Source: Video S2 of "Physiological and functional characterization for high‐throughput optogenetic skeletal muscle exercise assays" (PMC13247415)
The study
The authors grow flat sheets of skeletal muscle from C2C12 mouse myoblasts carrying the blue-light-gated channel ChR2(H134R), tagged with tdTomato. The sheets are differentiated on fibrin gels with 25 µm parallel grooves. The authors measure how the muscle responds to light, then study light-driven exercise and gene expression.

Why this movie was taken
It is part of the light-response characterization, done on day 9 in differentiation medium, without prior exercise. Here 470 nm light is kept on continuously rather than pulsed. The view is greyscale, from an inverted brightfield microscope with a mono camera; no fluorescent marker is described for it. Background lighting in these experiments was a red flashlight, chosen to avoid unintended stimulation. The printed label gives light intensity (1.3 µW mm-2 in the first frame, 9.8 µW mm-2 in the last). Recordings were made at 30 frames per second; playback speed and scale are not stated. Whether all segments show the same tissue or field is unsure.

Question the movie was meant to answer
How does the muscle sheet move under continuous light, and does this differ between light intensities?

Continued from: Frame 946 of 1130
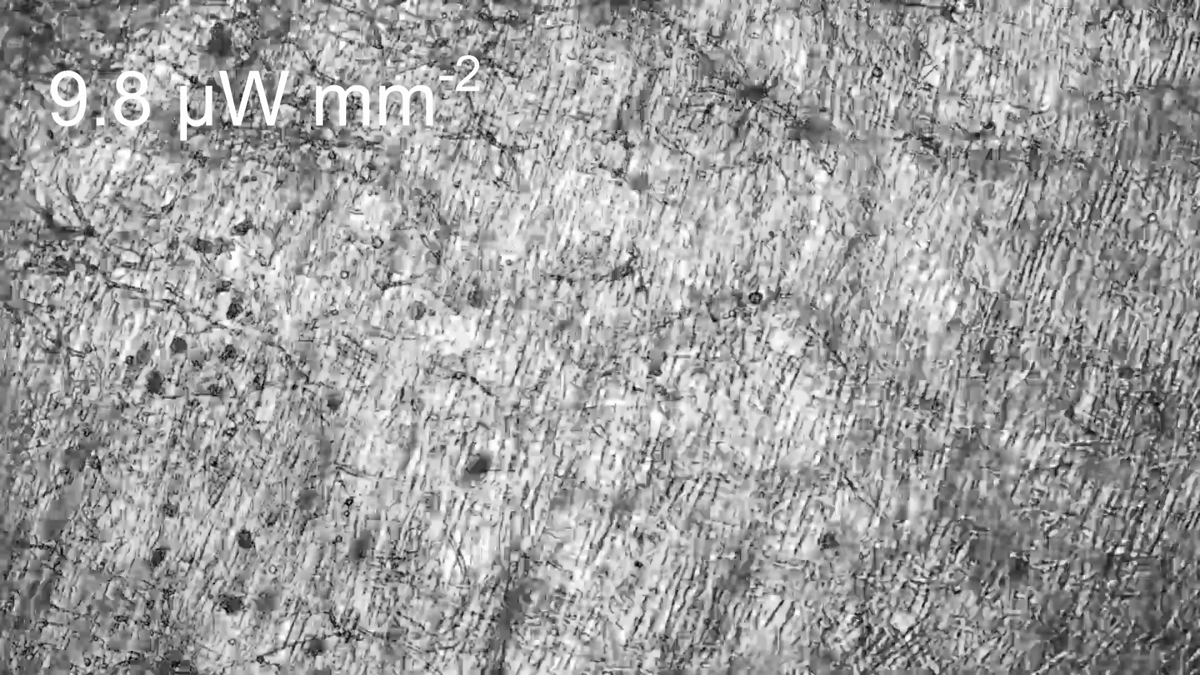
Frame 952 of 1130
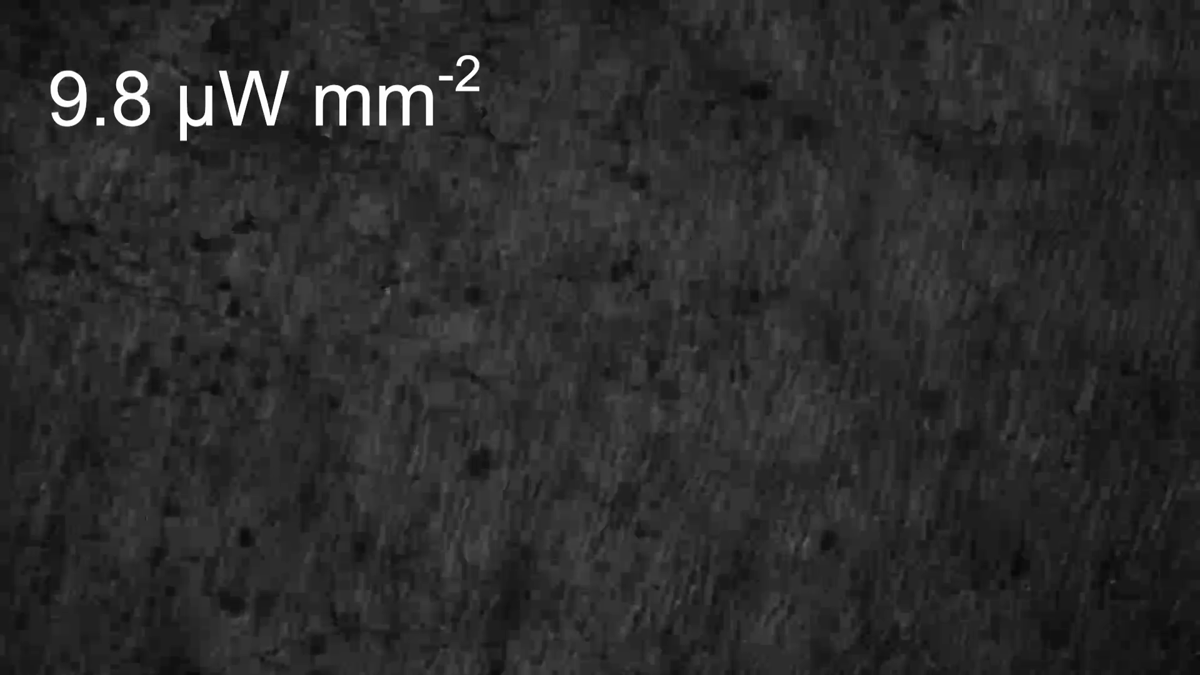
The myotubes fire again almost at once. Movement begins at about frame 947, the rounded bodies and lower tissue are clearly displaced at 949, reach their farthest near 951 and are still recoiling at 952. The pull is about as large as this sheet's dark-phase twitch and follows the one ending at 943 to 945 after about 10 frames, 0.3 s in real time. Compression of these darkening frames makes exact positions coarse.

The upper fibrous band moves less than the lower tissue, as before, so the same myotubes probably drive each pull. Spiking so soon after relaxation argues against lasting sodium-channel block, and the near-rest position at 945 argues against fused tetanus.

The bodies stay darker than their surroundings, so the dimming still looks like camera adjustment and ChR2 is probably carrying current. In the dark this same sheet fired sparsely, with a rest of nearly two seconds; two pulls within about 10 frames suggest that light is shortening the wait for threshold.

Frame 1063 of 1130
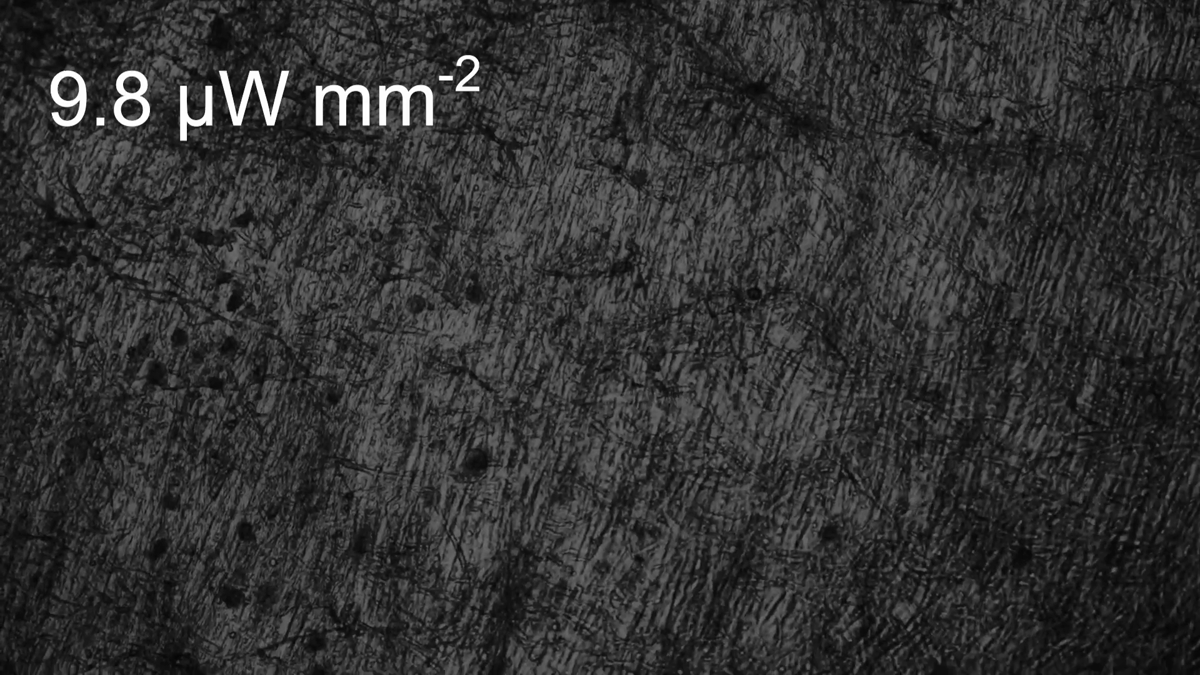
The muscle fires a sustained train of twitches under probable continuous 470 nm light. Ten peaks follow, near frames 959, 970, 984, 993, 1006, 1018, 1028, 1041, 1054 and 1063, spaced by 8 to 14 frames. That is about 2.6 per second if playback is real time, hardly faster than the 2.4 to 2.5 per second of the 7.4 µW mm⁻² trial in this same field. The clip ends in the middle of a pull.

The pulls do not fade over the train and are about as large as those at 7.4 and as the dark twitches. The lower and lateral tissue moves farthest, with the centre and upper fibrous band about a quarter to a third less. A modestly higher dose therefore neither strengthens nor clearly speeds contraction here.

Between most twitches the sheet comes back to its dark resting position, though some short gaps leave it slightly displaced. Calcium is cleared in each cycle, so neither fused tetanus nor lasting block dominates. This sheet fired only once in the dark before the light, which strengthens the case that steady ChR2 current paces the train.

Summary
Aligned C2C12 myotubes pull on a soft fibrin gel. Blue light opens ChR2, and spikes release calcium for contraction; calcium reuptake and gel recoil restore position. Each trial shows a dark phase, then a one-step saturation at frame 227, 565 or 893 that most likely marks 470 nm light onset, because bodies bright before it are dark after it. Rates assume real-time playback at 30 frames per second.

In the 1.3 µW mm⁻² trial the sheet twitched six times in the dark, about 1 s apart (63 to 207). Under light, twitches reappear at 259 to 261 and 269 and, once the view clears, come about 1.9 per second (298 to 425).

In another field at 7.4, the dark phase holds one full twitch (543 to 547) and the end of another. Under light the sheet fires about 2.5 times per second from 619 to 765.

At 9.8, the same sheet twitched once in the dark (841). Under light it fires about 2.7 times per second from 943 to 1063.

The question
Under continuous light the sheet makes a sustained train of brief twitches, faster than its own dark firing in all three trials. It returns to, or close to, its dark resting position between most of them, so there is no fused tetanus, lasting silence or large held tension.

Intensity makes little visible difference. Twitch size does not clearly grow from 7.4 to 9.8 in the same tissue, and light twitches are about as large as dark ones there. Rate rises slightly, from 2.5 to 2.7 per second; the lower 1.9 at 1.3 comes from another field with its own dark beat. One recording per intensity cannot establish a dose effect. The first second or more of each response is hidden by glare.

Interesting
1. Myotubes fire without blue light, rhythmically in the first field (63 to 207) and sparsely in the second (543, 841). This could reflect intrinsic pacing, and it would inflate apparent light responses. Sure of the twitches, fairly sure that light was off. Record longer under red light alone, with ChR2-negative sheets and tetrodotoxin.

2. Steady light produces twitch trains. In explanted soleus muscle, continuous illumination gave one transient contraction that fell to baseline (PMC4475236, where light was far brighter). Dim light may instead hold the membrane near threshold, speeding pacing while letting it recover. Sure of the trains; the mechanism is a guess. Record membrane voltage, or a red-shifted calcium indicator, across intensities in random order.

3. The sheet moves together but unevenly: the streaked side of the first field moves about half as far as the patchy side or less, and the centre and upper fibrous band of the second about two thirds as far as the lower tissue. Responsive myotubes may be clustered, or anchorage may vary. Confident of the unevenness, unsure of the cause. Map tdTomato, calcium and gel strain in the same field.

